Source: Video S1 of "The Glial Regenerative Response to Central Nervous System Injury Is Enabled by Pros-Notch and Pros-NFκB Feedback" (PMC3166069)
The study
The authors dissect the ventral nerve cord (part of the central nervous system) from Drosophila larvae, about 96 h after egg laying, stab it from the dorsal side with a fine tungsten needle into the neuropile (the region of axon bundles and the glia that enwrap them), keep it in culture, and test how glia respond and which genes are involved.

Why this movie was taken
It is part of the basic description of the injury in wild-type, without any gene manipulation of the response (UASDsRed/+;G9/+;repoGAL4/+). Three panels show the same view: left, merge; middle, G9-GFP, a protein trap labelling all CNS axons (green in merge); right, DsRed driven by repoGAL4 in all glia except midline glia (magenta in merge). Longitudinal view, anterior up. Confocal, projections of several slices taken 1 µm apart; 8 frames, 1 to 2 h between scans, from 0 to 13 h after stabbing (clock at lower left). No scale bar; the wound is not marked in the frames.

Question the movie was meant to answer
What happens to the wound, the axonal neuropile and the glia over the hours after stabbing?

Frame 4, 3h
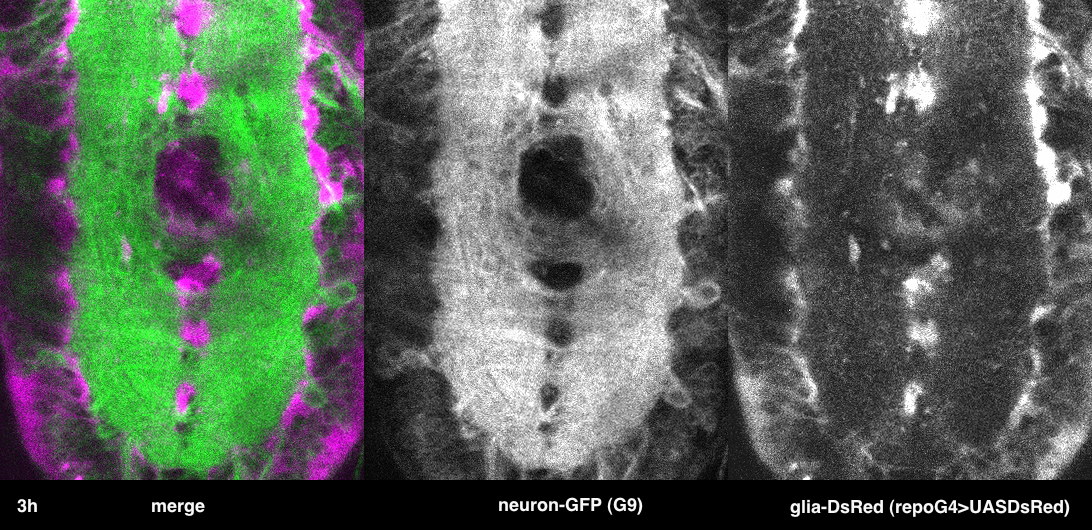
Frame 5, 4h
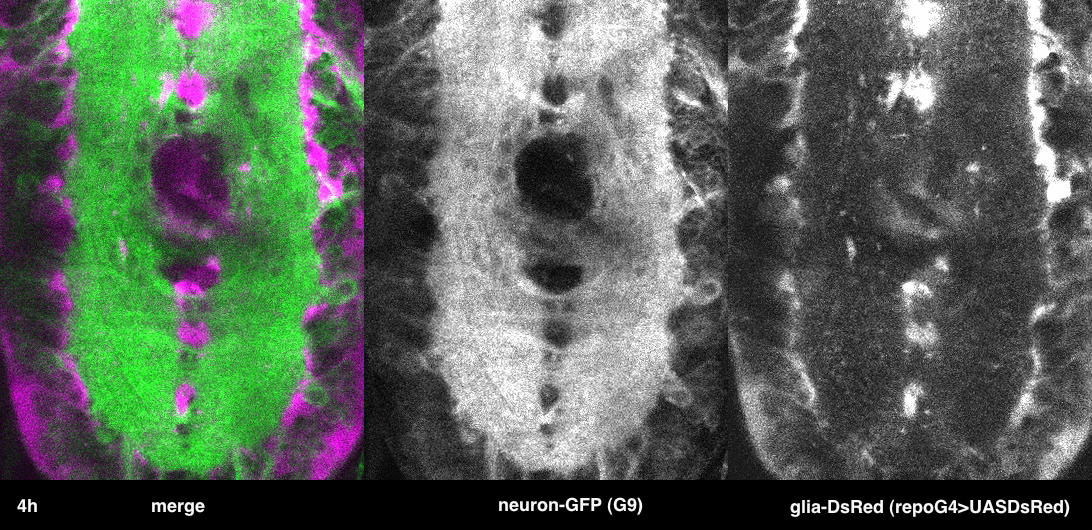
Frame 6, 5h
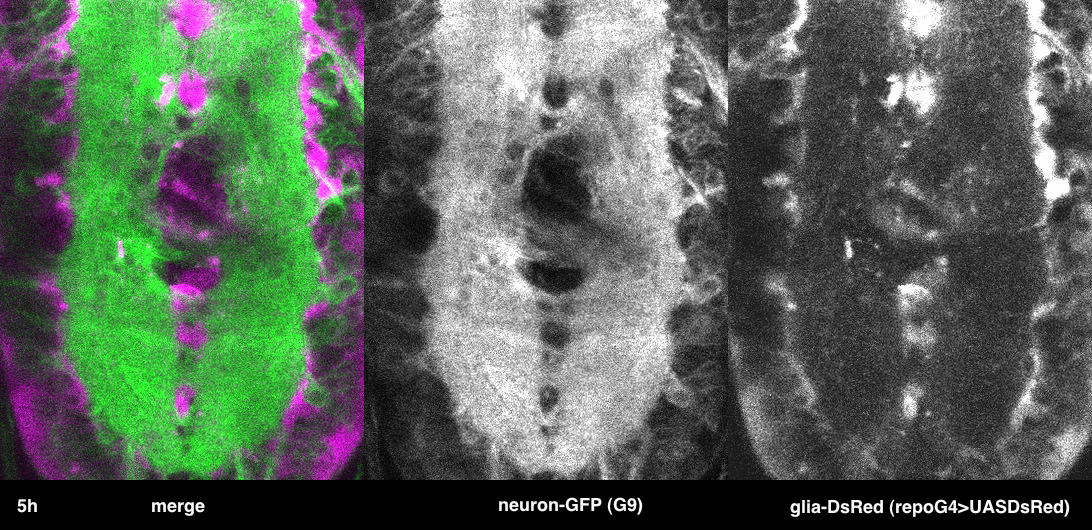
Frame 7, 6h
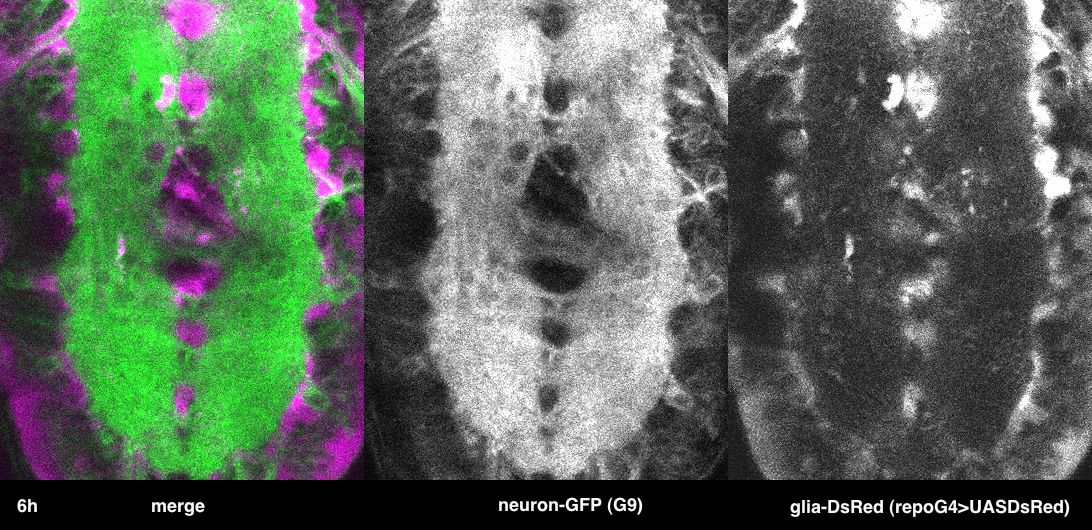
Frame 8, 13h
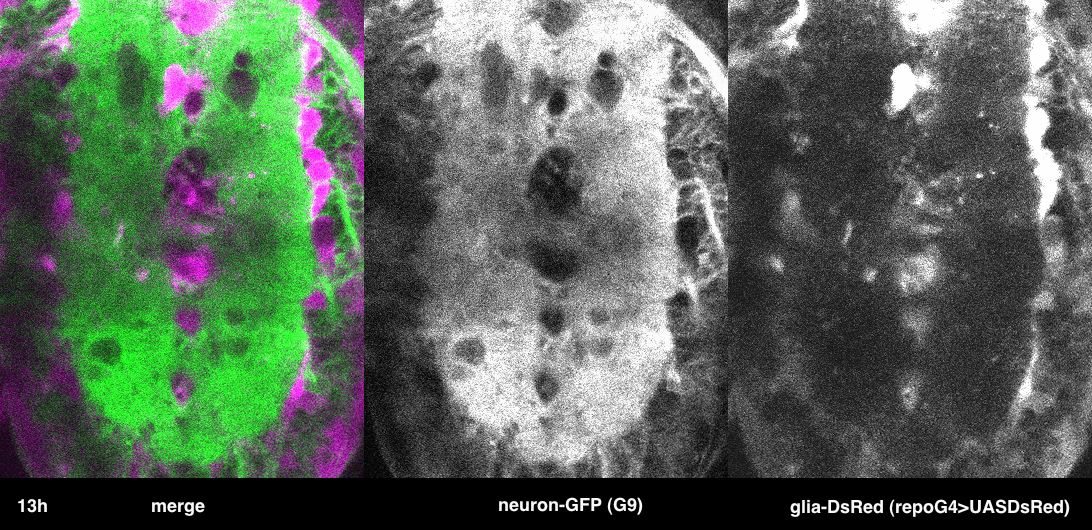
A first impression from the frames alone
The wound switches from enlarging to shrinking between 4 and 5 h, before glia visibly occupy much of it. Seen: the axon-free hole grows to about twice its 0 h area by 4 h, is smaller at 5 and 6 h, and is smaller than at 0 h by 13 h, though still open. At the turn, repo-positive material is only a faint loop; it becomes conspicuous at 6 h. Inference: closure may start by subsiding swelling or by tension in axons or unlabelled midline glia, rather than by repo-positive glia filling the space. A turn within one hour suggests a switch, but one wound and a possible depth change limit this.

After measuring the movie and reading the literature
Nerve-cord wound grows, then shrinks after four hours
In one of one wild-type nerve cords filmed from the start, the stab hole roughly doubles by 4 hours and is smaller from 5 hours on, a grow-then-shrink course the authors already plot; the movie cannot show that closure starts without glia.

What cannot be tested comes first: wound volume, thin glial membranes, unlabelled midline glia and mechanical tension are all out of reach of this movie, and only one wild-type cord is filmed from the start.

A needle stab leaves a hole at the midline of the axon mass. In 1 of 1 cords it grows 2.3-fold by 4 h, loses 17% by 5 h and 37% by 6 h, and is slightly smaller than at the start by 13 h. The 4 h peak survives all seven thresholds. Tissue far from the wound matches across the turn as well as before, so the whole stack did not jump in depth; the 13 h comparison is weaker. One change of sign between hourly frames does not reveal a switch.

The claim about glia is half right. Bright glial signal is scarcest at 4 h, but fainter signal overlies about 40% of the hole at 3 and 4 h. In a projection it could lie above or below the hole.

The hole closes from one side: the upper-left rim moves in by a third or more, the lower-left rim stays, and an axonal strand crosses the upper hole at 5 h. The area lost becomes axon-rich, 0.24 to 0.78 of neuropile GFP, with little glial signal, at three of three thresholds. The same measurement does find glia filling a hole in the NotchICD movie, in the posterior hole before axon signal returns, so it is not blind. Two things go against an axon-first reading: glial signal in the refilled zone nearly doubles in the same hour, though near background, and both NotchICD holes fill with glia. A local shift of axons in depth would also look alike. Cord-wide loss of swelling is unlikely, because the next hole does not shrink at 5 h.

The paper reports the main result: wounds expand, then shrink with glial invasion after 6 h, with the 25 C curve nearly flat by 4-5 h and peaking at 6-7 h. That curve includes vacuoles and uses the largest outline in the stack, so an earlier turn of one hole does not contradict it. Its figure shows this cord at 0, 3, 6 and 13 h. Figures 2 and 3 show thin glial processes lining holes, just what cytoplasmic DsRed could miss. Later work repeats the sequence after crush and ties shrinkage to glial genes.

Verdict: real but largely known. Local, axon-first refilling is a weak lead from one cord.

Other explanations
1. LOCAL DEPTH OR TISSUE SHIFT bringing an axon strand over the hole: about 20%. For: subset of slices projected, lateral registration only, one-sided change, sudden strand; stab wounds are deep three-dimensional lesions (Fig S1). Against: far regions match as before, and loss continues at 6 h.
2. GLIA-LED CLOSURE by thin or faint processes: about 12% as sole cause. For: faint DsRed always present; bright spots near the upper-left rim at 3, 5, 6 h; DsRed rise simultaneous with the turn; S7, 2 of 2 holes; Fig 2D,E and 3F,G show thin glial processes lining vacuoles, which cytoplasmic DsRed could miss. Against: fraction >40 in the refilled zone was near zero (0.00-0.02) at 4 h.
3. SUBSIDING SWELLING, cord-wide: under 5%, since the next hole does not shrink at 5 h at any of 4 thresholds. A local version is not excluded.
4. TENSION in axons or unlabelled midline glia: untested. A straight strand is not a force measurement.

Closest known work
NEAREST: PMC3166069 (source, opened): same expansion then shrinkage, plotted, this very cord figured; says shrinkage follows glial invasion after 6 h. Left as new: only the hole's earlier, one-sided turn in one cord.
PMC5004445 (opened passages): larval crush, expands by 24 h, shrinks by 48 h; glial kon knockdown stops shrinkage. Same sequence, slower, fixed points.
PMC6419527 (opened passages): review; expansion tied to cell death, shrinkage to the glial response.
PMC9008705 (opened passages): same view.
PMC3168872 (opened passages): synopsis of the source.
PMC8214735, PMC8128074: seen in search only.
A search for axon-tension or pre-glial CNS wound closure found nothing on point; one search is weak evidence of absence.

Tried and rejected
First segmentation merged the wound with the posterior hole and clipped its left edge; replaced. Cord-wide swelling as sole cause: disfavoured by the neighbouring hole. Gross focus jump at 4-5 h: rejected by far-region correlations. Automated vacuole counts were erratic (0 at 0 h, dip at 6 h): no vacuole trend claimed. A claim that glia are absent at the turn: rejected (39% of the hole above the faint threshold). Absolute glial amount: not claimed, since display scaling and projection depth are unknown. In S7, loose thresholds (0.45-0.55 of the relative step) do not follow the holes after about 10 h, when their contrast is gone; only the 4-9 h windows are used.

